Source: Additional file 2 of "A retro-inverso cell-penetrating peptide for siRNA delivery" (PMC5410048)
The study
The authors make RICK, a peptide of D-amino acids in the reversed sequence of the cell-penetrating peptide CADY-K. They mix it with siRNA to form nanoparticles and test their structure, protease resistance, membrane interaction and gene silencing.

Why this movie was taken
It follows dual-labelled nanoparticles applied to living U87 human glioblastoma cells. The siRNA carries Cy3b (red) and the RICK peptide carries Atto633 (shown green); the peptide:siRNA molar ratio is 20. Nanoparticles were added directly to cells in complete medium at the very beginning of imaging. Spinning disk confocal, 60x oil objective, 37 °C. Four panels: top left, overlay of both colours on the transmitted-light image; top right, transmitted light alone; bottom left, red (siRNA); bottom right, green (peptide). The panel layout is inferred from the frames. The printed clock (apparently h:min) runs from 00:00 to 01:50, about 2 min per frame. Scale bar 20 µm.

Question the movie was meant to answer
Where are the siRNA and peptide signals relative to the cells, and does the distribution or amount of either change over about two hours?

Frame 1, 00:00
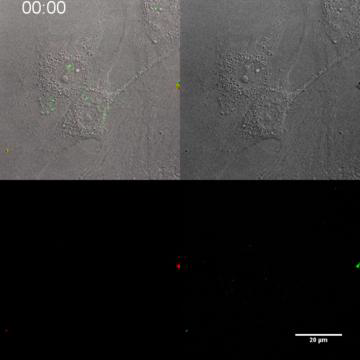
U87 glioblastoma cells are adherent and flat, and two of them sit side by side here, with smooth nuclei holding nucleoli and surrounded by granular cytoplasm that is probably rich in vesicles and lipid droplets. A thin process runs from the pair toward a third cell. These cells are about to meet nanoparticles in which cationic, amphipathic RICK holds anionic siRNA by charge. Related peptides enter by direct membrane crossing, endocytosis or both: in HeLa cells the parent peptide CADY carried siRNA mainly straight through the membrane, with little overlap with early endosome markers and no need for heparan sulfate (PMC3187819). Silencing requires the siRNA to be free in the cytosol, where RISC can load it. Because D-residues resist proteases, RICK should survive in serum-containing medium. Labelling each partner separately tests whether they arrive together and later part, although a dye reports its own location, not whether the siRNA is intact or active.

At time zero, delivery has barely begun. Cy3b-siRNA and Atto633-RICK coincide in one bright particle and one small, faint one, both away from the two central cell bodies, which fits intact complexes or aggregates still outside these cells. The cells show no clear siRNA. Faint peptide-channel patches over them could be early peptide or autofluorescence; they are barely above background in the single channel, so this is the baseline.

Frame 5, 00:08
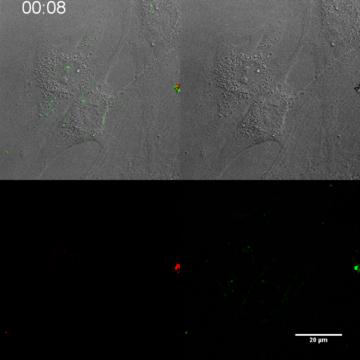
RICK is probably beginning to associate with the U87 cells, while siRNA delivery remains undetectable or nearly so. In its own channel, the Atto633-RICK signal rises slightly but steadily over these eight minutes, as small spots over both cells and a thin streak along the free side of the lower one. The streak fits peptide at the plasma membrane, and the spots could be surface clusters or early endosomes. These sites already had faint signal at time zero, so autofluorescence is not excluded, and a focus drift that blurs the nucleoli could contribute to the rise.

Cy3b-siRNA shows at most a trace over the upper cell. Free peptide, likely present at a ratio of 20, could reach membranes without cargo, though a weaker siRNA signal could look the same. The large extracellular aggregate keeps both partners; their partial offset probably reflects uneven composition or movement between exposures, and does not establish siRNA release.

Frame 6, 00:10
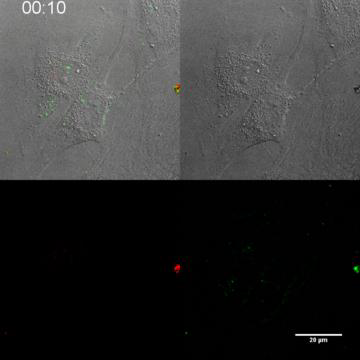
The U87 cells probably keep accumulating RICK at the sites that already held it, with siRNA still barely detectable. Atto633-RICK spots become slightly brighter and more distinct, most clearly in the granular cytoplasmic lobe below the upper cell, while the spot over that cell's nuclear region and the streak on the lower cell's free edge stay in place. Such fixed positions over two minutes suggest bound or vesicle-held peptide rather than freely diffusing particles. The granular location would suit endosomes, but surface clusters above the cytoplasm look the same here. The focal plane has shifted again, sharpening the process toward the third cell, so part of this small gain may be optical.

Cy3b-siRNA over the upper cell remains a diffuse trace near background, without puncta matching the peptide spots. In the bright aggregate the two labels stay offset by about half a micrometre, as at 00:08. Its overlap changes little, so uneven composition and movement between exposures both remain possible, and siRNA release is not shown.

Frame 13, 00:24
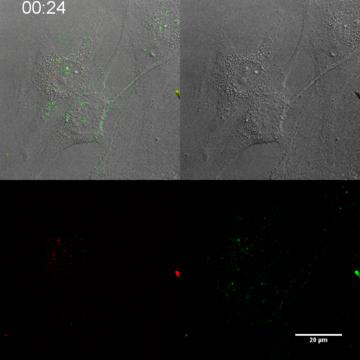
The upper U87 cell now holds clearly detectable siRNA. The earlier Cy3b haze resolves gradually into small puncta in the granular cytoplasm on one side of its nucleus, whereas the lower cell shows almost none. Clusters in this vesicle-rich zone could be complexes inside endosomes, stuck on the overlying membrane, or lying in the cytoplasm after crossing it directly, the route reported as dominant for the parent peptide CADY in HeLa cells (PMC3187819). At least one siRNA punctum coincides with a new Atto633-RICK punctum, fitting cargo and carrier arriving together.

RICK spots also increase in number over both cells, and the peptide becomes detectable over the third cell and faintly along the process between them. The streak on the lower cell persists, so the peptide still spreads more widely than siRNA; free peptide or differences in detection could explain this. Spots over the nuclei might be nucleolar peptide or surface clusters. Without spreading Cy3b signal in the cytosol, the movie gives no evidence of free siRNA, and the large aggregate still carries both partners.

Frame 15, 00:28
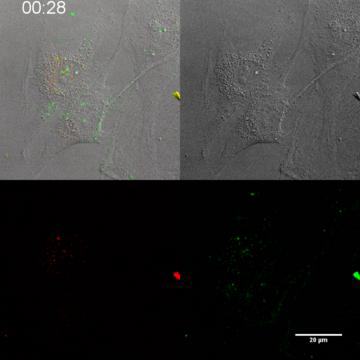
The upper U87 cell seems to be taking siRNA into more of its granular cytoplasm: faint Cy3b puncta now extend around more of the nucleus, while the brightest one holds its place and still coincides with Atto633-RICK. This gradual spread fits several small complexes arriving and entering endosomes, though a focus shift could also reveal more of them. The signal stays punctate, so escape into the cytosol is still not shown.

Over the nucleus, a spot that earlier showed mainly RICK now overlaps with Cy3b. That makes peptide alone in the nucleolus less likely, and suggests complexes on or in the thin layer of cell above the nucleus. The lower cell has only a trace of siRNA in its granular zone, possibly the start of later uptake, while its RICK-rich edge is unchanged.

A bright RICK particle newly appears beyond the upper cell without matching Cy3b. It could be cargo-free peptide aggregate, or a complex that moved between exposures.

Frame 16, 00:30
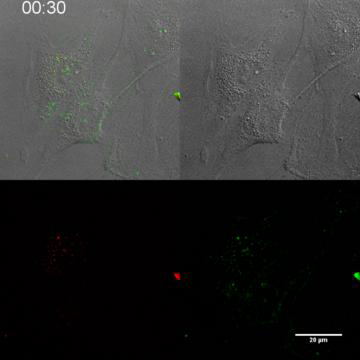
The U87 cells are mostly holding what they have already captured. In the upper cell, Cy3b-siRNA puncta keep their places around the nucleus, and the brightest still coincides with Atto633-RICK, as expected for complexes confined in endosomes or bound to membrane. The siRNA looks weaker in the overlay but persists in its own channel, so this is not loss or release. The spot over the nucleus also still carries both labels, and the lower cell has only a trace of siRNA.

The RICK particle beyond the upper cell is gone, so it was probably drifting in the medium; its disappearance leaves open whether it carried cargo. By contrast, a RICK spot near the thin cell edge below and to the side of the pair brightens and appears to shift by about 2 µm along with that edge. This suggests peptide attached to a moving membrane, although a focus change could contribute.

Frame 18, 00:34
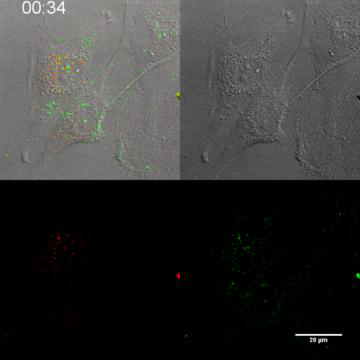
The upper U87 cell gains siRNA quickly: over four minutes its total Cy3b signal rises by about 40% as existing puncta around its nucleus brighten and others emerge in the granular cytoplasm. Many lie among Atto633-RICK puncta, consistent with complexes collecting in vesicles or on the overlying membrane. The even larger gain in the overlay is partly a display change, since its background brightens too. Over the nucleus, Cy3b and RICK now sit slightly apart within one cluster. Mixed complexes or movement between exposures could explain this, so it does not show unpacking. The signal remains punctate, without evidence of free siRNA in the cytosol.

The lower cell now has a little more Cy3b haze in its granular zone, probably slow, weaker uptake.

The neighbouring thin cell edge moves roughly 5 µm over these four minutes, apparently retracting toward its own cell and thickening. Its RICK spot travels along, strengthening the view that this peptide is carried by the cell, though surface and internal vesicles cannot be separated here.

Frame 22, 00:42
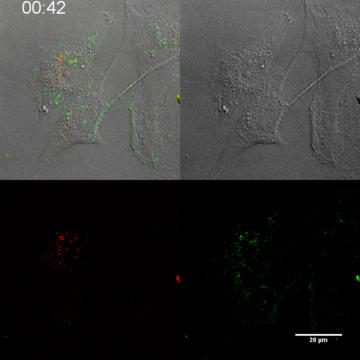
The upper U87 cell keeps gaining siRNA while it rearranges its attachments. Its total Cy3b signal rises by about half over these eight minutes, with Atto633-RICK still among the puncta. The brightest punctum beside its nucleus instead stays level until 00:40 and doubles in the final two minutes, just as the cell recoils. This could be crowding of several compartments as the cytoplasm is drawn together, vesicle fusion, or a focus change, because RICK over both cells also steps up then. Cy3b stays punctate, so free cytosolic siRNA is still not shown.

Between 00:40 and 00:42 a knob at the end of what looks like this cell's trailing process jumps nearly 20 µm toward the cell body, and the cell margin on that side draws in. This fits adhesions letting go and a stretched tail recoiling under actomyosin tension. The nuclear region shifts about 3 µm away from the tail over the whole interval, most of it during the recoil, and the RICK spot over it and the RICK patch in the granular lobe move too, so both are held by the cell.

The neighbouring cell's edge retracts another 6 µm or so more gradually, with RICK now lining much of it, probably as membrane-bound peptide gathered in the folding margin. The lower cell's siRNA haze becomes a few faint puncta, supporting slow uptake.

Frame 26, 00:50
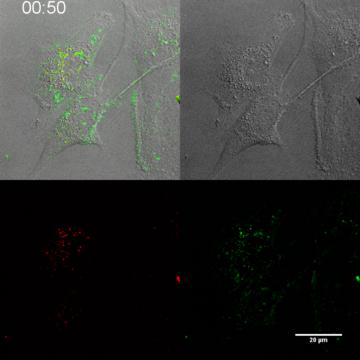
The upper U87 cell keeps its siRNA in a slowly growing set of separate compartments. The large Cy3b cluster beside its nucleus resolves within two minutes into a row of puncta, and several others brighten by 00:50. My earlier suggestion of vesicle fusion is therefore weakened: crowding of endosomes or surface complexes, or a focus shift, fits better. Many Cy3b puncta lie near or overlap Atto633-RICK, so most carrier and cargo could still be together. The stronger overlap in the overlay is partly display, because its brightness alternates between frames. Diffuse cytosolic siRNA is still not visible.

The same cell's arm opposite the lower cell becomes clearer out to its ruffled tip, with RICK spots a few micrometres farther along it. This fits extension or filling with cytoplasm, though focus also changes.

The third cell begins to show siRNA as well: one faint Cy3b punctum appears over it and holds its place through 00:50 while slowly brightening, with RICK close by. Capture by this cell is likely, far weaker than in the upper cell.

The neighbouring cell's edge retracts only about 2–3 µm more and straightens, probably under cortical tension, still lined by RICK. In the lower cell, siRNA remains faint.

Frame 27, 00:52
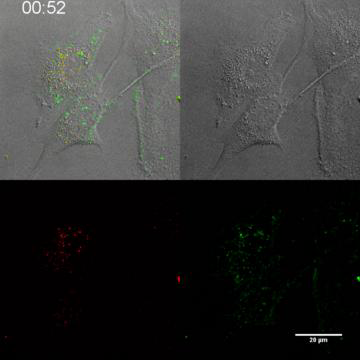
The U87 cells mostly hold their cargo over these two minutes. In the upper cell, Cy3b-siRNA puncta keep nearly the same pattern beside and around the nucleus, and Atto633-RICK puncta persist among them. This fits complexes retained in endosomes or bound to membrane, with no diffuse signal to suggest siRNA entering the cytosol. Both labels look weaker in the overlay but change little in their own channels, so this is neither peptide loss nor unpacking. The lower cell still has only faint siRNA in its granular zone, while RICK remains along its free edge, so the difference in uptake between the two cells persists.

The neighbouring cell continues to retract slowly: its edge draws back about another 1 µm, and a RICK spot just inside moves about 2 µm the same way. Shared movement again suggests that the cell carries this peptide, on its surface or in vesicles.

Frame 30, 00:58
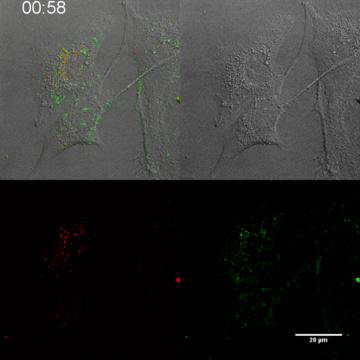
The upper U87 cell retains its siRNA beside the nucleus rather than visibly releasing it. Cy3b puncta keep a row along the nuclear border with others scattered through the granular cytoplasm, while Atto633-RICK appears as many fine puncta in the same zone. The nuclear outline is sharper now, and the siRNA lies mainly around it. Late endosomes or lysosomes gather near the nucleus in many cells, and CADY-delivered siRNA partly overlapped an acidic-compartment dye after an hour (PMC3187819), but no organelle marker tests this here and directed transport inward is not seen. A brief rise in overlaid siRNA over both central cells at 00:56 has gone by 00:58, with little change in the single channel, so it is not a pulse of uptake or release. The lower cell's siRNA remains a faint haze, while the single Cy3b punctum over the third cell stays put and brightens slowly.

The neighbouring cell's edge draws back about 2 µm more, mostly in its lower part, with its RICK streak moving alongside. Its margin now runs without a visible break past the thin process up to the third cell's granular cytoplasm, so this is probably the third cell's own broad sheet. The slow retraction fits cortical tension with gradual loss of adhesion, and the peptide stays attached to or inside the moving margin.

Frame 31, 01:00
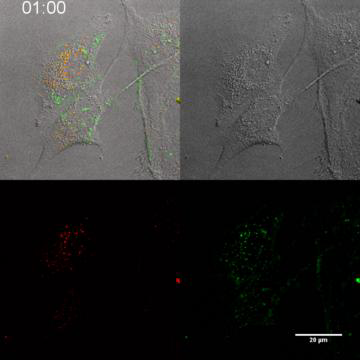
The U87 cells keep most of their cargo in place, and the lower cell may be adding a little siRNA. In the upper cell, Cy3b puncta hold their row along the nuclear border and their scatter through the granular cytoplasm, with fine Atto633-RICK puncta still among them, as expected for complexes retained in endosomes or on membrane. The stronger siRNA in the overlay is mostly the recurring display change, because the single channel barely changes, so this is not a burst of uptake. No diffuse cytosolic siRNA appears.

In the lower cell, faint Cy3b puncta are slightly more distinct along its granular zone, which supports slow uptake, though the focal plane has moved. That shift brings the upper cell's ruffled tip into view and probably also a small knob on the lower cell's corner, so neither shows new protrusion.

The neighbouring cell's lower margin draws back another 1–2 µm with RICK still lining it, continuing its slow retraction.

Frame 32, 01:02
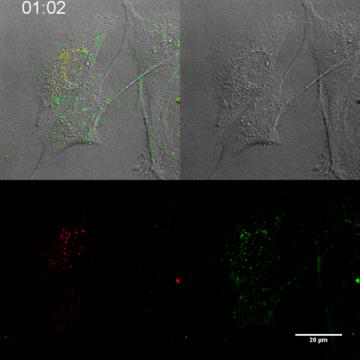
The U87 cells are retaining both partners, with little new uptake over these two minutes. In the upper cell, Cy3b-siRNA keeps its row of puncta along the nuclear border, slightly dimmer and without diffuse cytosolic signal, while Atto633-RICK puncta persist in the same zone. The overlay's apparent move from siRNA-rich toward equal mixing is again mostly display, so it does not show carrier and cargo recombining. The lower cell's siRNA barely changes in this step, but it now stands about a quarter above its level at 00:50, which supports the slow gain suggested at 01:00.

The thin process between the pair and the third cell is now in sharper focus, and RICK appears as a faint row of spots along it, without clear matching siRNA. This fits peptide bound to its membrane or held in small vesicles, but directed transport is not shown. The lower cell's corner knob fades with the same shift, supporting a focus effect.

The neighbouring cell's lower margin draws back about 1 µm, and a RICK spot inside moves similarly. Folds at its lower end are clearer, possibly slack membrane gathering during retraction.

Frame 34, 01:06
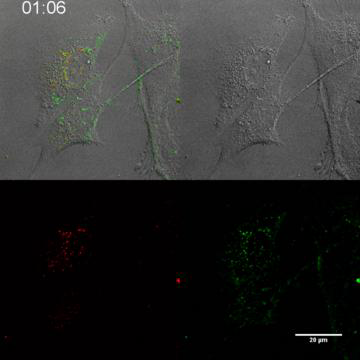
The U87 cells keep collecting RICK while the neighbouring cell continues to pull in. A Atto633-RICK streak along the gap-facing margin of the upper cell's arm brightens by about half in four minutes, and the peptide total over both cells edges upward. Bound peptide gathering in a thickening or folding margin could do this, as could fresh binding or better focus; no matching siRNA is seen there. In the upper cell, Cy3b-siRNA puncta keep nearly the same pattern along the nuclear border, with small brightness and position changes at the nuclear pole that fit compartments jostling locally or slipping through the focal plane. Without diffuse Cy3b signal, free cytosolic siRNA is still not shown. The lower cell's faint siRNA haze rises by about a tenth, in line with its slow gain since 00:50.

The neighbouring cell's lower margin draws back about another 2 µm, with RICK still along it. The folds at its lower end now fan out as fine strands trailing behind the edge, so they are probably retraction fibres still anchored to the substrate rather than only slack membrane, as I suggested. The thin process looks straighter, perhaps under more tension, though sharper focus could contribute.

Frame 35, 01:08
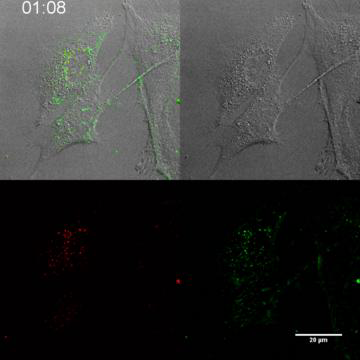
The U87 cells are again mostly holding what they have captured. In the upper cell, Cy3b-siRNA puncta keep their row along the nuclear border and their scatter through the granular cytoplasm, as expected for complexes confined in vesicles or bound to membrane. The overlay's swing toward RICK is display, because both labels barely change in their own channels, so siRNA is not leaving its carrier. The RICK streak on the upper cell's arm keeps its new brightness, so it was not a momentary effect. The lower cell's siRNA stays a faint haze, and the single Cy3b punctum persists over the third cell. A small RICK spot appears in the cell-free gap without clear Cy3b, probably a drifting particle.

The neighbouring cell's lower margin draws back at most about 1 µm, while the tangle of strands behind it stays in place, which supports retraction fibres still anchored to the substrate. The thin process now bows slightly near the third cell, so the rise in tension I suggested at 01:06 is not supported.

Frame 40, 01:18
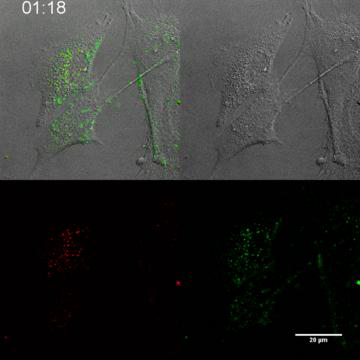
The neighbouring cell resumes its retraction, now mainly at its lower corner. The corner and its RICK patch move together about 7 µm toward the cell body, fastest between 01:12 and 01:14, while the strand tangle gathers into a rounded knob with fine fibres still trailing from it. The fibres are probably still anchored, with slack membrane or a small cell remnant rounding up as tension falls. My reading of the whole tangle as retraction fibres was therefore too simple.

The upper cell's granular cytoplasm draws in by about 2 µm on its outer side, and the siRNA puncta there shift with it, as expected for cargo held by the cell. Peptide is still accumulating: Atto633-RICK rises by about a seventh over the upper cell and a quarter over the lower one. Cy3b stays punctate and gains no more than about a tenth in the upper cell, so RICK arrives without a matching burst of siRNA, and free cytosolic siRNA is not shown. The lower cell's siRNA remains faint. Beyond the pair, faint Cy3b patches appear over the third cell's granular cytoplasm and on the RICK-lined margin, so siRNA is reaching more of the cells, weakly. The RICK spot in the gap disappeared within two minutes, supporting a drifting particle.

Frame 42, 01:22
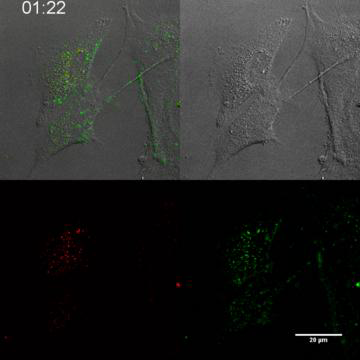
The U87 cells mostly hold their cargo, with one local siRNA change beside the upper cell's nucleus. At the nuclear pole facing its ruffled arm, a Cy3b punctum that was already present stays level to 01:20, then jumps by more than half at 01:22 to become the cell's strongest, with Atto633-RICK spots at about the same place. Endosomes carrying both partners may be crowding there, or this cluster may be coming into focus, since the nuclear outline also sharpens. Elsewhere Cy3b stays punctate and no brighter, so neither general uptake nor cytosolic release is shown. The Cy3b punctum that had held its place over the third cell is no longer visible there, through movement, a focus change or loss of signal. The overlay's fading by 01:22 is display, because both single channels hold steady, and the lower cell's siRNA remains a faint haze.

The neighbouring cell's retraction has nearly paused: its margin and RICK-lined lower corner move by less than about 1 µm, perhaps because tension is now balanced by remaining adhesions. The knob behind it looks smaller, but it could be leaving the focal plane, so its resorption is not established.

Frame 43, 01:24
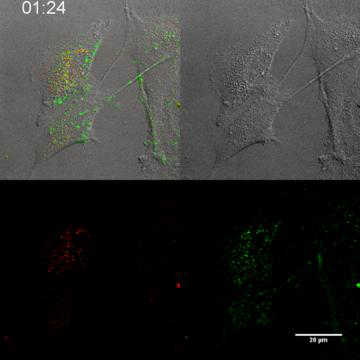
The U87 cells retain both partners, and the upper cell's strongest siRNA spot does not last. At the nuclear pole facing the ruffled arm, the Cy3b punctum that had brightened by 01:22 now appears as a short arc of weaker puncta, while Atto633-RICK spots persist in the same area. Neighbouring endosomes moving slightly apart could do this, but the nuclear outline blurs at the same time, so a focus change is at least as likely. The local crowding I suggested at 01:22 is therefore not supported as a lasting build-up. Cy3b puncta along the nuclear border look slightly more distinct but stay separate, with no diffuse siRNA to suggest cytosolic release. The overlay's apparent gain of siRNA in both central cells is mostly the recurring display change, because the lower cell's own Cy3b signal remains a faint haze.

The neighbouring cell's RICK-lined margin holds its position, extending the pause in retraction. The knob behind it looks more irregular but is still there, so it has not been resorbed.

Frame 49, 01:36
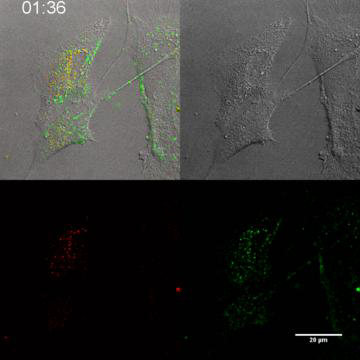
The U87 cells keep their cargo while the lower cell slowly reshapes. Its margin facing the gap bows inward by about 3 µm between still-anchored points, which fits actomyosin tension pulling on a few remaining adhesions, while the tapering tail at its outer corner and the thin fibre beyond it stay in place. On its opposite side a RICK patch shifts gradually about 3 µm outward, and a refractile granule nearby moves the same way by a similar distance, so the peptide is probably carried with the cytoplasm. The lower cell's RICK rises by about a tenth, but its siRNA stays a faint haze.

In the upper cell, Cy3b puncta hold their row along the nuclear border and their arc at the nuclear pole, with Atto633-RICK puncta still among them. Total Cy3b slips by a little under a tenth while RICK holds, too little to read as unpacking. This persistence suggests retention in vesicles or on membrane, without diffuse siRNA to show cytosolic release. The overlay's swings in mixing are display.

The neighbouring cell's pause ends modestly: its RICK-rich lower corner creeps 3–4 µm toward the cell body, and the knob behind remains. A bright RICK particle without clear Cy3b appears only at 01:26, probably drifting through the medium.

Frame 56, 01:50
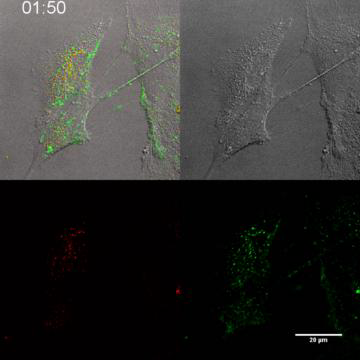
The lower U87 cell abruptly gathers RICK near its tail, without a matching gain in siRNA. A compact Atto633-RICK patch appears at its outer corner at 01:46, shifts about 5 µm to the tail base by 01:48 and stays there. A small bump in transmitted light accompanies it, so this is probably a membrane fold or ruffle moving along the retracting margin and concentrating bound peptide. A particle captured from the medium is also possible. The cell's Cy3b haze remains faint, with only a slight outward shift. Its gap-facing corner draws in about 2 µm and loses its spike, as expected when an adhesion gives way.

The neighbouring cell's RICK-lined lower corner barely moves, so its retraction has largely paused again.

The upper cell still holds Cy3b puncta among RICK puncta, but its total Cy3b is now roughly 15–20% below the level at 01:24 while RICK is slightly higher. A small fixed particle beside the cells keeps its Cy3b, which argues against simple bleaching; a focus change, siRNA breakdown or export, or dispersal below detection could contribute. Over nearly two hours, this movie therefore shows gradual, unequal siRNA accumulation that levels off, punctate retention, and continuing arrival of more widespread RICK, with no visible spread of siRNA into the cytosol; weak release below detection remains possible.

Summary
RICK probably carries siRNA onto and into U87 cells, where both can remain together. At 00:00, clear signal from both partners coincided only in particles outside the two central cells. Faint Atto633-RICK rose over the cells by 00:08–00:10, before distinct Cy3b-siRNA. By 00:24 the upper cell held siRNA puncta, at least one coinciding with RICK. Its siRNA climbed fastest from about 00:30 to 00:50, reached roughly 85% of its maximum by 00:58, levelled off around 01:10–01:26, and was about 15–20% lower by 01:50. RICK did not level off in the same way: from 00:58 to 01:50 it rose by about 40% over the upper cell and about doubled over the lower one. The lower cell's siRNA crept up to about a sixth of the upper cell's, and the third cell showed faint siRNA from about 00:42.

The cells also moved. The third cell's broad free edge (the "neighbouring" edge in the notes) retracted from about 00:28, with pauses, and carried RICK along. A tail, probably the upper cell's, recoiled nearly 20 µm between 00:40 and 00:42, and the lower cell's gap-facing margin bowed inward by 01:36. Known actomyosin contraction and adhesion loss could explain this. Siting in vesicles is inferred, because no organelle or membrane marker was used; the parent peptide CADY entered HeLa cells mainly by crossing the membrane directly (PMC3187819).

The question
The movie answers partly. Both signals increase at the cells: 00:00 shows almost none, 00:30 shows puncta of both, and 00:58 shows much stronger siRNA in the upper cell. From 01:08 to 01:50 siRNA is retained there, at first with a small further gain and then a slow decline, while RICK keeps accumulating and remains more widespread, including along edges and the process. Many puncta lie close together or overlap, so carrier and cargo probably arrive and stay together in part. The single channels are the reliable evidence, because overlay brightness varies, but compression blurs the finest puncta. Surface binding, internalisation and endosomal escape are not separated; no diffuse cytosolic siRNA is visible, but weak release could be missed. Silencing is not tested.

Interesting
1. Two touching cells accumulate siRNA very unequally from 00:24 to 01:50, although both carry RICK. They may differ in membrane composition, endocytosis or exposure to particles; CADY entry did not need heparan sulfate (PMC3187819), so proteoglycans are a weaker candidate. The difference is clear in this pair, but its cause is unknown. Measuring many cells by three-dimensional imaging with endocytic tracers and a membrane dye would test this.

2. RICK keeps rising after siRNA has levelled off, and lines margins and the thin process with little or no matching siRNA; only the third cell's margin shows faint Cy3b, from about 01:08. Cargo-poor peptide may bind membrane and concentrate in folds, moving with retracting edges. Association with the cell is likely, but absence of cargo is uncertain because Cy3b may be harder to detect. Peptide alone, lower molar ratios, a membrane dye and a surface quencher would help.

3. Several cells retract during exposure, with abrupt tail recoil at 00:40–00:42. This could be ordinary motility, light stress or a response to membrane-active peptide. Retraction is clear; a treatment effect is speculative. Untreated and peptide-only cells under identical illumination, with and without myosin inhibition, would distinguish these.

